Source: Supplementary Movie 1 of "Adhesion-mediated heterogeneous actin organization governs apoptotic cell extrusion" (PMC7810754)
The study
The authors use a UV laser to trigger apoptosis in single cells of cultured MDCK (dog kidney epithelial) monolayers, film how the dying cell is removed from the sheet, and test what the neighbours' actin and adhesions do in it.

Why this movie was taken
It is part of the basic description of extrusion in untreated monolayers. F-actin is labelled with Lifeact-Ruby; the text describes mosaic cultures of labelled and unlabelled wild-type cells, so some cells may be dark. The cell in the middle is the one followed for extrusion. This is one confocal view with two heights overlaid: the colours show height, not different molecules. Magenta is actin at the basal plane, green is actin at the apical plane, 4 µm above. Any arrows were added by the authors. The printed clock runs from 0 to 99 min, about 3 min per frame; 0 min is probably just after the laser pulse. Scale bar 10 µm.

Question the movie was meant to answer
How is actin arranged at the basal and apical levels in the cells around a dying cell, and how does this change over time?

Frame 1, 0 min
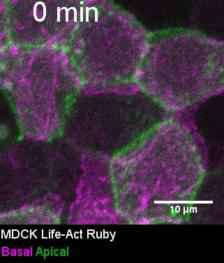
An MDCK monolayer is a sheet of polarised cells joined by E-cadherin junctions, with a contractile actomyosin belt near the apex and, at the base, stress fibres and protrusions gripping the substrate. When a cell dies, its neighbours must expel it without opening the barrier. Earlier work points to two tools: an actomyosin cable contracting around the dying cell, and basal lamellipodia crawling beneath it (PMC7349681). Imaging actin at two heights asks where and when each one acts.

The target cell carries little or no Lifeact signal, so most of the actin at its edge can be assigned to labelled neighbours. It still fills a broad polygon about 15 µm across, with no sign yet of being squeezed out. Apical actin lines its contacts with labelled neighbours, strongest along the lower-right one, as expected of ordinary junctional belts; no closed ring is evident, though unlabelled neighbours would hide parts of one.

Basal actin of the upper neighbour already reaches about 2 µm past its apical border, toward the target. This could be a small cryptic lamellipodium or simply a slanted lateral wall. The lower-right neighbour probably spreads a broad basal sheet about 5 µm beneath an unlabelled cell, up to the target's lower edge: the sheet has no labelled apex above it and runs into that neighbour's basal actin without a clear border. A different labelled cell could own it, but either way basal overlap probably precedes any response to death.

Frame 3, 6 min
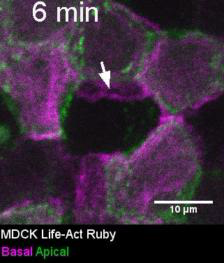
The neighbours are now extending actin beneath the dying cell, while their apical borders show no inward constriction. The upper neighbour's basal strip has widened from about 2 to over 3 µm, with its front advancing roughly 1 µm, mostly after 3 min. Its thin, wavy, actin-rich rim and dimmer interior, marked by the authors' arrow, look like a lamellipodium, favouring that over the slanted wall I allowed earlier. Arp2/3-driven branched actin probably powers it. At the right-hand corner, basal actin from labelled cells now blunts the target's pointed tip; the lower sheet gains a brighter edge but barely advances.

By 3 min the target had lost its faint haze at both heights, by about half basally and 40% apically, while a neighbouring unlabelled cell changed little. Laser bleaching or actin loss explains this better than basal detachment alone. Apical actin on the target's contacts also fell by roughly 30–45%, against about 10% at distant borders, so the first junctional response is a dimming, part of it perhaps the target's own lost signal, rather than assembly of a ring. Basal actin strengthens in the left and lower-right neighbours near the target, suggesting bundling under altered tension, though a small focus change could contribute.

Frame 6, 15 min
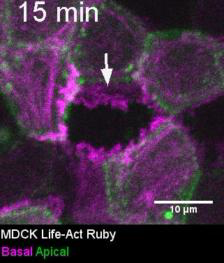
The response has spread from one neighbour to nearly all the labelled ones: each now pushes basal actin beneath the dying cell, so the uncovered base loses about 40% of its area in 9 min and its typical depth falls from about 8.5 to 5.5 µm. The left neighbour's edge brightens by 9 min, then spreads into an irregular, actin-dense protrusion. The lower-right cell and lower sheet turn from smooth to ragged by 12 min, and the sheet gains 1–1.5 µm. The upper lamellipodium adds roughly 1 µm, its front breaking into lobes. Uneven, separately timed fronts suggest local Arp2/3-driven protrusion, probably Rac-dependent, rather than a basal purse-string, which should smooth the edge.

The left and lower-right edge actin I read as tension-driven bundling now looks more like early protrusion, though the left cell keeps distinct stress fibres behind its front.

Apically, neighbours' borders barely move. Actin stays along the left and lower-right contacts and rises by roughly a fifth from 6 min, without forming a dense band or ring; some of this rise could be spill-over from the bright basal fronts beneath.

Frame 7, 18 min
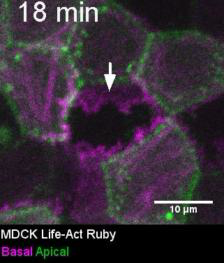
The upper neighbour keeps crawling beneath the dying cell, but its lamellipodium now advances as two separate lobes. Each lobe gains roughly 1 µm and reaches 5–6 µm past the cell's apical border, while the stretch between them stalls or slips back slightly. Local bursts of branched-actin assembly, alternating with stalling or retraction where adhesion is weak, would give this scalloped front; a contracting basal cable would tend to straighten it. The lower sheet stays ragged without clear net gain, and the lower-right cell gathers actin into a compact clump at its front, perhaps a new ruffle.

The left neighbour's dense edge dims and thins without advancing. This could be protrusion collapse, but basal actin falls by about a fifth even in distant cells, so a small upward focus shift probably contributes. Apical actin on the lower-right and left contacts is essentially unchanged, and the upper neighbour's faint apical border shows no clear inward movement in this step.

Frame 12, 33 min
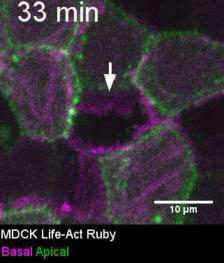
The neighbours switch from vigorous ruffling to holding smoother fronts, and coverage of the dying cell's base stalls. Protrusion continues to 24 min, mainly from the upper lobes and the lower-right cell, whose clump swells into a ball at 21 min, then thins and merges into its margin, fitting a transient ruffle; the lower sheet gains less than 1 µm. The upper neighbour's lobes then slip back slightly while the stalled stretch between them fills in, so its front evens out with little net gain. The uncovered area stays near 50 µm² from 24 to 30 min, and at 33 min the gap is still about 12 by 5.5 µm.

By 33 min basal actin forms a thin, dense arc along the lower edge. This smoothing is what I said a contractile cable would produce, so one may be starting there; however, the upper front stays broad and diffuse, and damped protrusion could also smooth edges.

Apically, the left neighbour accumulates bright actin clusters along several micrometres of its contact, probably junction reinforcement or an early cable segment. The upper neighbour's faint apical border may have moved inward by nearly 1 µm, the first hint of apical narrowing, but no closed ring is visible.

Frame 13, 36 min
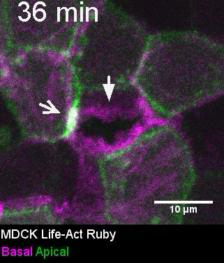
The neighbours now combine two responses: renewed basal crawling beneath the dying cell, and rapid actin assembly at the left contact. There, the separate apical clusters have merged within 3 min into a continuous, dense apical band about 7 µm long, marked by the authors' new open arrow, which they use for actin cables. Strong signal at both heights along about 5 µm of it suggests actin down the lateral contact rather than only an apical belt, though spill-over between planes could contribute. This is probably an early contractile cable segment, with RhoA-driven assembly and myosin II, but neither is labelled and the contact has not clearly shortened or moved inward. The lower-right neighbour's apical border also brightens by about a quarter, more weakly than the left, while a distant border does not.

Basally, the lower margin surges by roughly 1.5–2 µm as two broad protrusions with a notch between them, while the upper lamellipodium gains under 1 µm. The uncovered base loses about 60% of its area and shrinks to about 10 by 3–4 µm. This renewed ragged advance weakens my suggestion that the smooth lower arc was a basal cable; it was more likely a pause in protrusion. No closed apical ring is visible.

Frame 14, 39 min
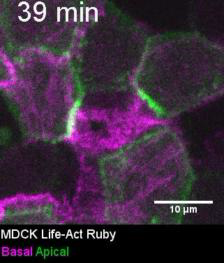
The neighbours have almost sealed the base beneath the dying cell. In 3 min the uncovered area collapses from about 10 by 3–4 µm to a hole roughly 2 µm wide, off-centre toward the left neighbour. The upper and lower lamellipodia meet first on the right, so closure runs leftward. The remaining hole has no dense actin rim and mottled actin fills the covered area, which favours converging, overlapping lamellipodia over a basal purse-string. Interior basal actin of most other cells changes by less than about 10%, so focus can explain little of this; the left neighbour's far side and a cell below it gain bright, ruffle-like basal edges instead, so protrusive activity may extend beyond the target's contacts.

Apically, the right neighbour now builds a dense band about 6 µm along its contact with the target. Unlike the left band, it is mostly apical. The left band keeps its length of about 7 µm but thins, and the brief brightening on the lower-right contact subsides. These opposing segments suggest a discontinuous contractile belt, probably assembling through RhoA and myosin II. The apical outline remains broad, so basal coverage is running well ahead of apical constriction.

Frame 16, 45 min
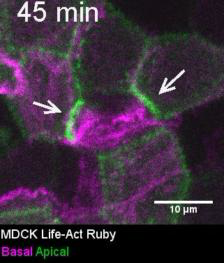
The neighbours have now sealed the base and are remodelling the actin beneath the dying cell. The last gap shrinks to a faint, narrow patch by 42 min and is gone by 45 min, again without a dense actin rim, so this closure still looks like lamellipodia meeting rather than a basal purse-string. The covered area then sorts into a wavy ridge on the right, present by 42 min, and a thick streak beside the left contact. These may be ruffles or seams where opposing sheets collide and overlap, which one label cannot separate. The upper margin of dense actin bows inward over a dimmer zone, either the upper neighbour's lamella spreading or actin retreating there.

Apically, the right band grows from about 6 to 7 µm, reaching both corners, and the left band, patchy at 42 min, is continuous and more purely apical at 45 min. The authors' arrows mark both. The bands barely approach each other and no ring closes, so belt assembly still precedes clear constriction.

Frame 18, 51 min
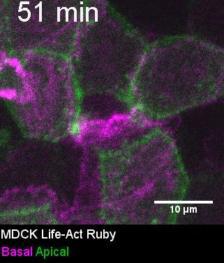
The contacts flanking the dying cell now lose or shorten their dense actin bands, the first convincing sign of narrowing above the sealed base. The right neighbour goes first: by 48 min its 7 µm band is gone, leaving bright spots and a rounder, dimmer cell edge. The left band follows, shrinking from about 7 to 5 and then roughly 2 µm. As it does, the left neighbour's kinked border straightens and shifts slightly inward. Stepwise shortening into a dense node fits actomyosin contraction, probably with myosin II. The right band's abrupt loss may also involve disassembly or junction release. Other apical borders persist, so focus alone is unlikely to explain this.

Basally, actin compacts into a strip about 4 µm deep with a bright ridge along its upper edge, while the dim zone above widens. This could be the upper neighbour's lamella relaxing as it spreads, or dense actin retracting. The two separate, asynchronous segments still argue against a single closed purse-string, though unlabelled neighbours could hide parts of one.

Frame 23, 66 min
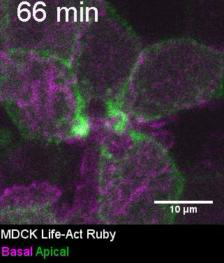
The neighbours now constrict the space above the sealed base, so apical closure begins in earnest only after basal coverage. The dark gap between the flanking contacts rounds up by 57 min and narrows from about 6–7 to 3 µm by 66 min. The left neighbour's node enlarges from 54 min into a dense clump with a tail along the contact. The right neighbour rebuilds apical actin, bunched into a hook-shaped cluster, so its band loss at 48 min was temporary. Probably RhoA-driven actomyosin contracts while anchored at junctions; the faint upper border means no closed ring is visible.

The lower-right neighbour does not simply move inward. Its outer apical corner is drawn roughly 3–4 µm toward the target, but the middle of its border, straight at 51 min, is pushed back about 2 µm into a rounded, actin-poor pocket, clearest at 63 min, with actin gathering at both lips. The dying cell's remaining profile probably bulges into this neighbour as the other contacts squeeze it; the rounded upper gap is probably another part of that profile, rather than only the upper neighbour's relaxing lamella as I suggested.

Basally, the dense strip dims abruptly at 54 min, falling from about 2.1 to 1.5 times the level of other cells by 66 min, and fragments, consistent with lamellipodia disassembling after closure. Basal actin elsewhere holds steady, so focus is an unlikely cause.

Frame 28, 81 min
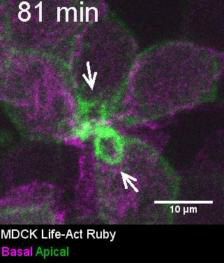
The neighbours draw their apical contacts together over the sealed base, and the lower-right cell assembles an actin ring beside the closure point. The dense left and right clusters converge mostly between 69 and 75 min, until the roughly 3 µm gap is largely bridged by apical actin; a smaller space stays flanked by apical actin near the upper neighbour. This supports apical constriction following basal sealing, probably by actomyosin.

The lower-right cell's two actin-rich lips join into a V by 72 min, cutting off the pocket that indented this cell at 63–66 min. The V's arms then extend around the same spot, closing into a ring by 78 min that is rounder at 81 min, about 5 µm wide. The ring therefore probably encircles a lobe of the unlabelled dying cell pinched off from the main gap, rather than the whole target; an engulfment cup is also possible. The pocket had largely filled to the cell's own apical level before the ring brightened, so the ring is newly assembled actin. The authors' open arrows mark both the ring and the upper space as sites of actin cables. In their companion film of another extrusion, with myosin labelled, late closure also passes through several small myosin-lined rings around separate dark lobes.

Distant cells change little, so focus alone cannot explain this.

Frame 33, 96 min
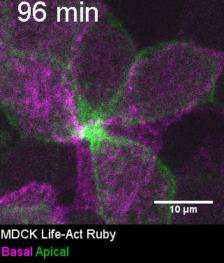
The neighbours finish closing the apical side, and their contacts now converge on one compact actin node over the sealed base, like the centre of a rosette. The lower-right cell's ring, about 5 µm wide at 81 min, fills in and shrinks toward the node by 87 min, becomes a patch by 90 min, and has merged into the node by 96 min. This fits local actomyosin contraction as a piece of the dying cell is squeezed upward, although disassembly or movement out of the plane could look similar. No separate actin-coated body is left inside that cell, which weakens the engulfment idea.

On the upper side, two actin prongs flank the remaining gap at 84 min. Actin bridges them by 87 min, and the gap fills to a diffuse wedge by 93–96 min. Closure thus proceeds through two small local rings rather than one visible purse-string. The node shrinks to about 5 µm, probably as contraction ends and new junctions form.

Basally, actin strengthens along the left neighbour's edge, and a thin line becomes continuous by 87–90 min between the upper neighbour and the sheet that crossed the target's base. These lines probably mark new contacts where the crawling neighbours meet. The unlabelled corpse's exit is inferred, not seen.

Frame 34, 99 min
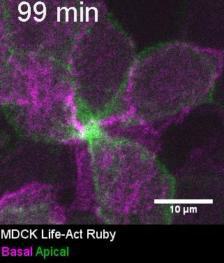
The neighbours compact the apical node further, completing the visible closure: its brightest part shrinks from about 4–5 to 3–4 µm in 3 min, losing roughly a fifth of its area, while borders of several cells still meet there. This fits final actomyosin contraction followed by actin disassembly as neighbours build contacts with one another, though one 3-min step cannot separate the two. The diffuse apical wedge on the upper side persists, so remodelling there is unfinished.

Basally, the two lines of actin that had been forming at the base brighten further rather than appearing anew. The left neighbour's edge beside the node becomes a continuous dense streak, and the line about 6 µm long from the node toward the right neighbour gains roughly a quarter in intensity. Because this line runs along the margin between the upper neighbour and the sheet below it, both streaks are probably actin at new contacts between the crawling cells, although bundles under tension from the node or a small focus shift could contribute.

No basal gap or apical ring reopens. Over the movie, basal crawling sealed the sheet by about 45 min, and apical constriction followed mainly after 54 min, suggesting the barrier was protected throughout, though permeability was not measured.

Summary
An MDCK sheet removes a dying cell while keeping itself continuous: neighbours crawl beneath it, then draw their apical contacts together above. At 0 min the target kept a broad outline, with ordinary junctional actin on its labelled contacts. By 6 min the upper neighbour was extending a lamellipodium, and by 15 min nearly all labelled neighbours were protruding. Their ragged, separately timed fronts fit branched-actin protrusion, probably Arp2/3-driven. The uncovered base stalled near 50 µm² at 24–30 min, lost about 60% of its remaining area by 36 min, was a 2 µm hole at 39 min and was sealed by 45 min.

Apical actin first dimmed on the target's contacts by 3 min, then built up into a 7 µm band on the left contact at 33–36 min and a similar one on the right at 39 min, while the outline was still broad. After these bands shortened or disappeared at 48–51 min, actin bunched into clusters. The gap narrowed to about 3 µm by 66 min, while part of the dying cell's outline bulged into the lower-right neighbour, and was largely bridged by 81 min. By 96–99 min neighbours met at one compact node, probably through actomyosin contraction, with thin basal actin lines between them. Extrusion of the unlabelled corpse itself is inferred.

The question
Basally, neighbours' actin forms broad, lobed sheets that converge beneath the target (18 and 39 min), with no dense cable around the closing hole, then dims and fragments from 54 min. Apically, actin starts as weak junctional lining (0 min), becomes separate dense bands (39 min), then clusters (66 min), small local rings (78–87 min) and finally a node (99 min). The two levels therefore differ in form and timing: the base seals by 45 min, and most apical narrowing follows 54 min.

The movie answers the basal part clearly for this one event and the apical part only partly. Unlabelled neighbours could hide parts of a ring, two planes miss the actin between them, and focus may drift. Myosin and force were not measured here.

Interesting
First, the apical bands are separate and unstable: the right band vanished at 48 min and actin later rebuilt there. Contraction may come in pulses at individual contacts, with junctions released between them. I am confident of the loss and return, less of the cause. The authors' companion film of another extrusion, with myosin labelled, also shows it unevenly distributed around the target. Fully labelled sheets with an E-cadherin reporter, plus laser cuts of each band, would test whether junctions release.

Second, the lower-right cell assembled a 5 µm apical ring at 72–81 min that filled in and merged with the node by 96 min. It formed where a rounded pocket had indented that cell at 63–66 min, so it probably squeezes a lobe of the dying cell; the companion film shows similar small myosin-lined rings late in closure. Engulfment is less likely. The ring is clear, its contents are a guess. Labelling the target's membrane in another colour and taking full z-stacks would show what it encircles.

Third, apical narrowing mostly waited until the base was sealed. Basal contact between neighbours might trigger it, or both could follow independent clocks; one event cannot decide. Delaying basal closure by local Rac or Arp2/3 inhibition in neighbours would show whether apical constriction is delayed too.

